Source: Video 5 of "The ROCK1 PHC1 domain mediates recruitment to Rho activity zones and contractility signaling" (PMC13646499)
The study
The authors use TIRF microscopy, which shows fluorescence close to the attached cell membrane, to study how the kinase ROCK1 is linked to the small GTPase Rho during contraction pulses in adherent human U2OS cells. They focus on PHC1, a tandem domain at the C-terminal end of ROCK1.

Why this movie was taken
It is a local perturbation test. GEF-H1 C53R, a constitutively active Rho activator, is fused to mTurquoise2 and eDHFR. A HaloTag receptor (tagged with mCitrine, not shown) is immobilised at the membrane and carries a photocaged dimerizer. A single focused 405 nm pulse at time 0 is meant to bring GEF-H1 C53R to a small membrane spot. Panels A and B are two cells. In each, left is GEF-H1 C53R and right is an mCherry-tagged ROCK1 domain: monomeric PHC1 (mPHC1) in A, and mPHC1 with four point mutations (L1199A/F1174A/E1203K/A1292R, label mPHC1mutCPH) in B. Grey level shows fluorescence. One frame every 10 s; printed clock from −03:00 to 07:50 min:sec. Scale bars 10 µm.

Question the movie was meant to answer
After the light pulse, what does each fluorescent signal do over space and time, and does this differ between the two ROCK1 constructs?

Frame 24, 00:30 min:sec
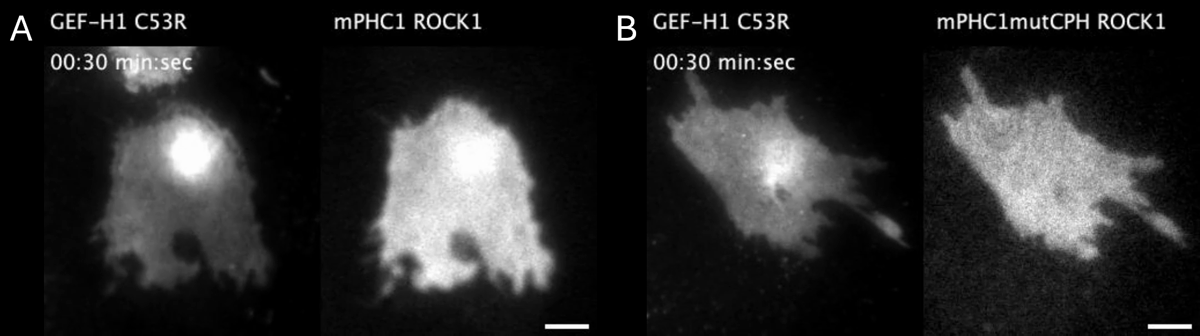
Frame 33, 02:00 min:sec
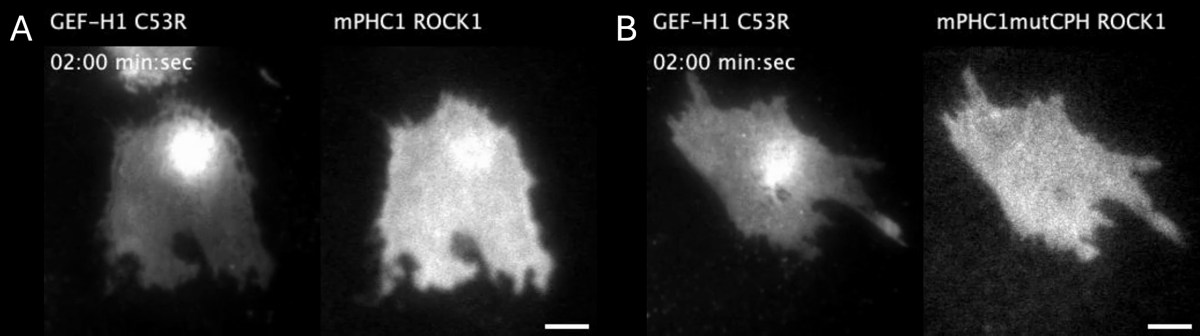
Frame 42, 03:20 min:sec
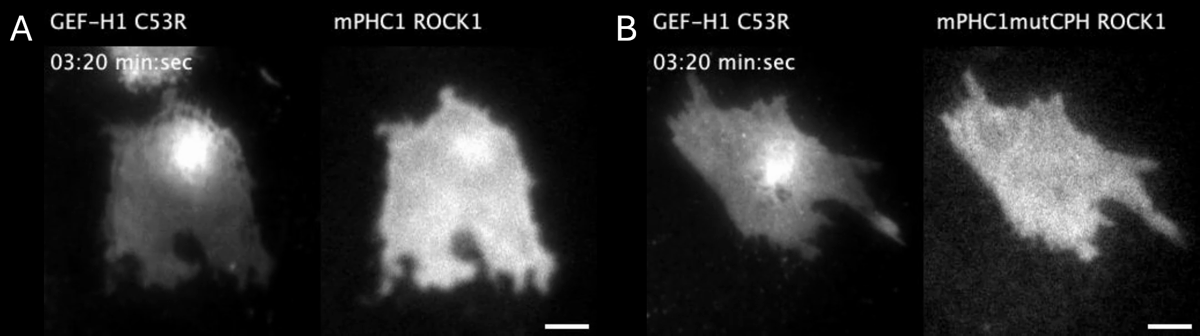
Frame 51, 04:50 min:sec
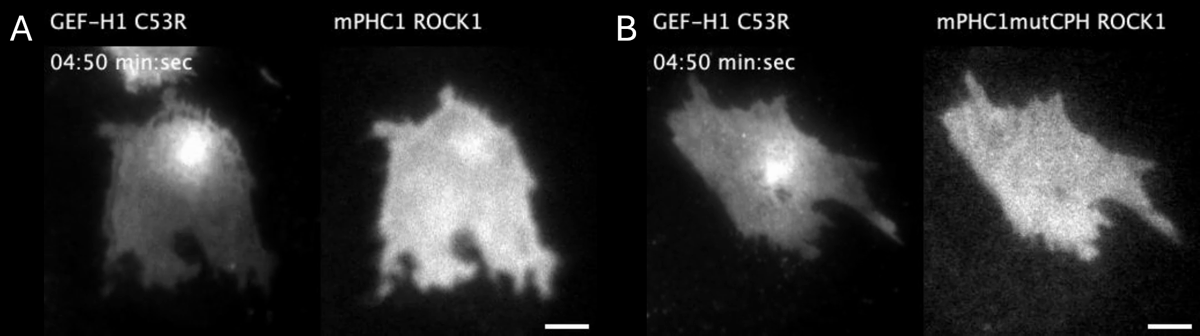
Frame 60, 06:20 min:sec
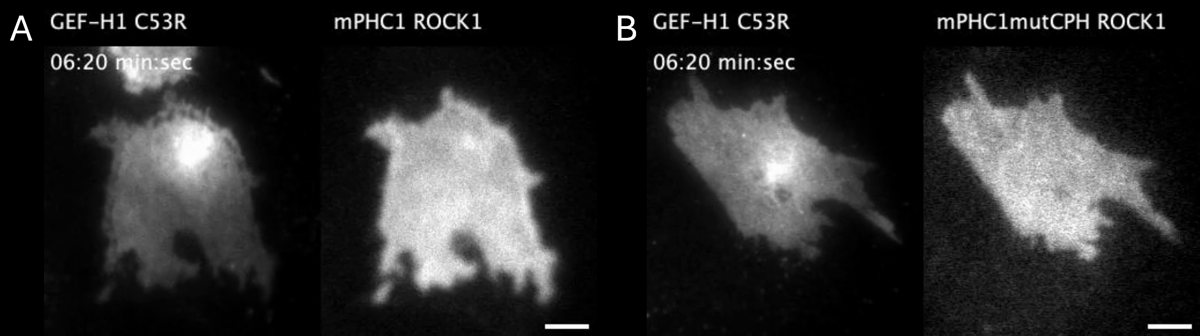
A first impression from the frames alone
Intact mPHC1 leaves a site that still holds abundant Rho activator. Frames: mPHC1 rises within about 10 s, then its core falls from about 25% to about 10% above its surroundings between 03:20 and 07:50. The activator flank stays about 1.9-2-fold above rest. mPHC1 elsewhere stays nearly level, so bleaching is a poor explanation. The tail therefore behaves as an adapting readout and not as a proportional copy of activator. Known: acute GEF-H1 C53R recruitment gives a fast Rho rise and a slower decay, attributed to myosin feedback (PMC7710677). Inference: Rho activity is falling. Alternatives are loss of a second membrane cue, competition for active Rho by full-length ROCK, other effectors or the GEF's own PH domain, or local bleaching of immobile bound protein.

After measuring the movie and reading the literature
ROCK1 domain leaves while the Rho activator stays
In the one cell shown, a ROCK1 fragment gathers within seconds where a Rho activator is pulled to the membrane, then mostly leaves over eight minutes although much of the activator remains, a transient response that the authors themselves report.

The cause of this decay cannot be tested in this movie: there is no Rho sensor, no myosin and no inhibitor, and only one cell shows intact mPHC1. What can be tested is whether the probe really leaves a site that keeps its activator. In that one cell it does.

The ROCK1 fragment mPHC1 brightens within the first frames after the pulse. Both cores are clipped early, so I measured rings around them. At 22-26 pixels, the activator excess goes from 132 to 97 grey levels while the mPHC1 excess goes from 38 to -5, with pre-pulse scatter near 1. Further out, at 40-44 pixels, the activator even rises slightly (1.49 to 1.54-fold) while mPHC1 falls from 1.7% above rest to 2.1% below. Loss of activator therefore cannot be the main reason. Same-size rings elsewhere in the cell stay level, which speaks against general bleaching or focus drift. The mutant fragment in cell B never rises and its core does not fall.

The likeliest reading is that mPHC1 follows local Rho activity, which rises and then declines under slow negative feedback. With the same tethered activator in the same cell line, a Rhotekin sensor peaked quickly and decayed slowly, and myosin arrived over minutes (PMC7710677). Rho also adapts in U2OS cells under a sustained Rac input (PMC10724141). In spontaneous pulses, mPHC1 and the Rho sensor follow the activator alike, with no lag, though this does not separate the rivals. Against certainty, the authors' pull-downs detected only unspecific interactions, mPHC1 falls fully to rest in the flank, and loss of another membrane cue or competition for active Rho is not excluded. Recruited proteins in Video 9 mostly persist for six minutes, although two of the three measured fade slightly.

The finding is not new. The source paper says the mPHC1 response 'is only transient (Fig 3L)' and links it to transient Rho activity. I could read the legend but no figure image was available; the blot supplement concerns another experiment.

One detail was not found in the passages I read: the mPHC1 zone narrows from 21.3 to 11.5 pixels half-width, the rim decaying first, while the activator patch widens. A single constant subtracted from the earlier profile, with a floor, reproduces this, so it need not mean a new mechanism. A Rho sensor beside mPHC1 in unclipped images, with and without myosin inhibition, would decide the cause.

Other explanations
1) GEF spreading or loss. For: the fitted GEF amplitude falls by about a third and the GEF patch widens; recruited proteins also fade slightly in V9C (247 to 235) and V9D (241 to about 220). Against: mPHC1 falls at rings where GEF is level or rises. As the main cause about 5%.
2) Loss of a second membrane cue, or competition for active Rho by full-length ROCK or other effectors. For: PHC1 has charge-based lipid binding and unspecific pull-downs. Against: nothing direct. About 18%.
3) Local bleaching of bound mPHC1. Against: other rings flat; exchange with a large unbound pool is inferred, not measured. About 2%.
4) Membrane lifting or thinning from the TIRF field. For: the flank ends about 3% below rest. Against: too small, and GEF stays high at the same place. The mutant core in cell B does not fall (179 to 184); its core-to-far ratio drops only because the surroundings rise (170 to 182), so it is no support. About 3%.
5) Clipping hides the peak and therefore understates the fall. Rejected.
About 2% is left for causes not considered.

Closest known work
PMC13646499 (source, opened in parts): same movie, same transient, same explanation. Nearest independent paper opened: PMC7710677 (Kamps 2020, opened in parts): same tethered GEF-H1 C53R in U2OS; Rhotekin sensor peaks quickly and decays slowly to a lower level, explained by delayed negative feedback; differs in probe. PMC10724141 (opened in parts): photoactivated Rac gives Rho responses that adapt during sustained input in U2OS and A431 cells, with myosin feedback as one proposed cause; differs in the input. PMC12113259 (search result only, not opened). Kowalczyk 2022, cited by the source, was not found under that name. Left as possibly new: only the narrowing of the mPHC1 zone in one cell.

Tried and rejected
First Gaussian fit had a stuck background parameter from 32-bit numbers and was replaced. The free-width fit gave 21 to 8 px for mPHC1, but it starts in clipped frames; the less clipped half-width (21.3 to 11.5 px) is preferred. Neighbour cell and debris failed as flicker references. The automatic mPHC1 centre in a check landed on a cell edge and was discarded. Lag analysis gave zero for both probes and does not separate the rivals. An earlier idea that the mutant cell loses signal at the core was wrong: its core is level and its surroundings rise. A static function of GEF level was tested and rejected: at rings with level or rising GEF, mPHC1 still falls.

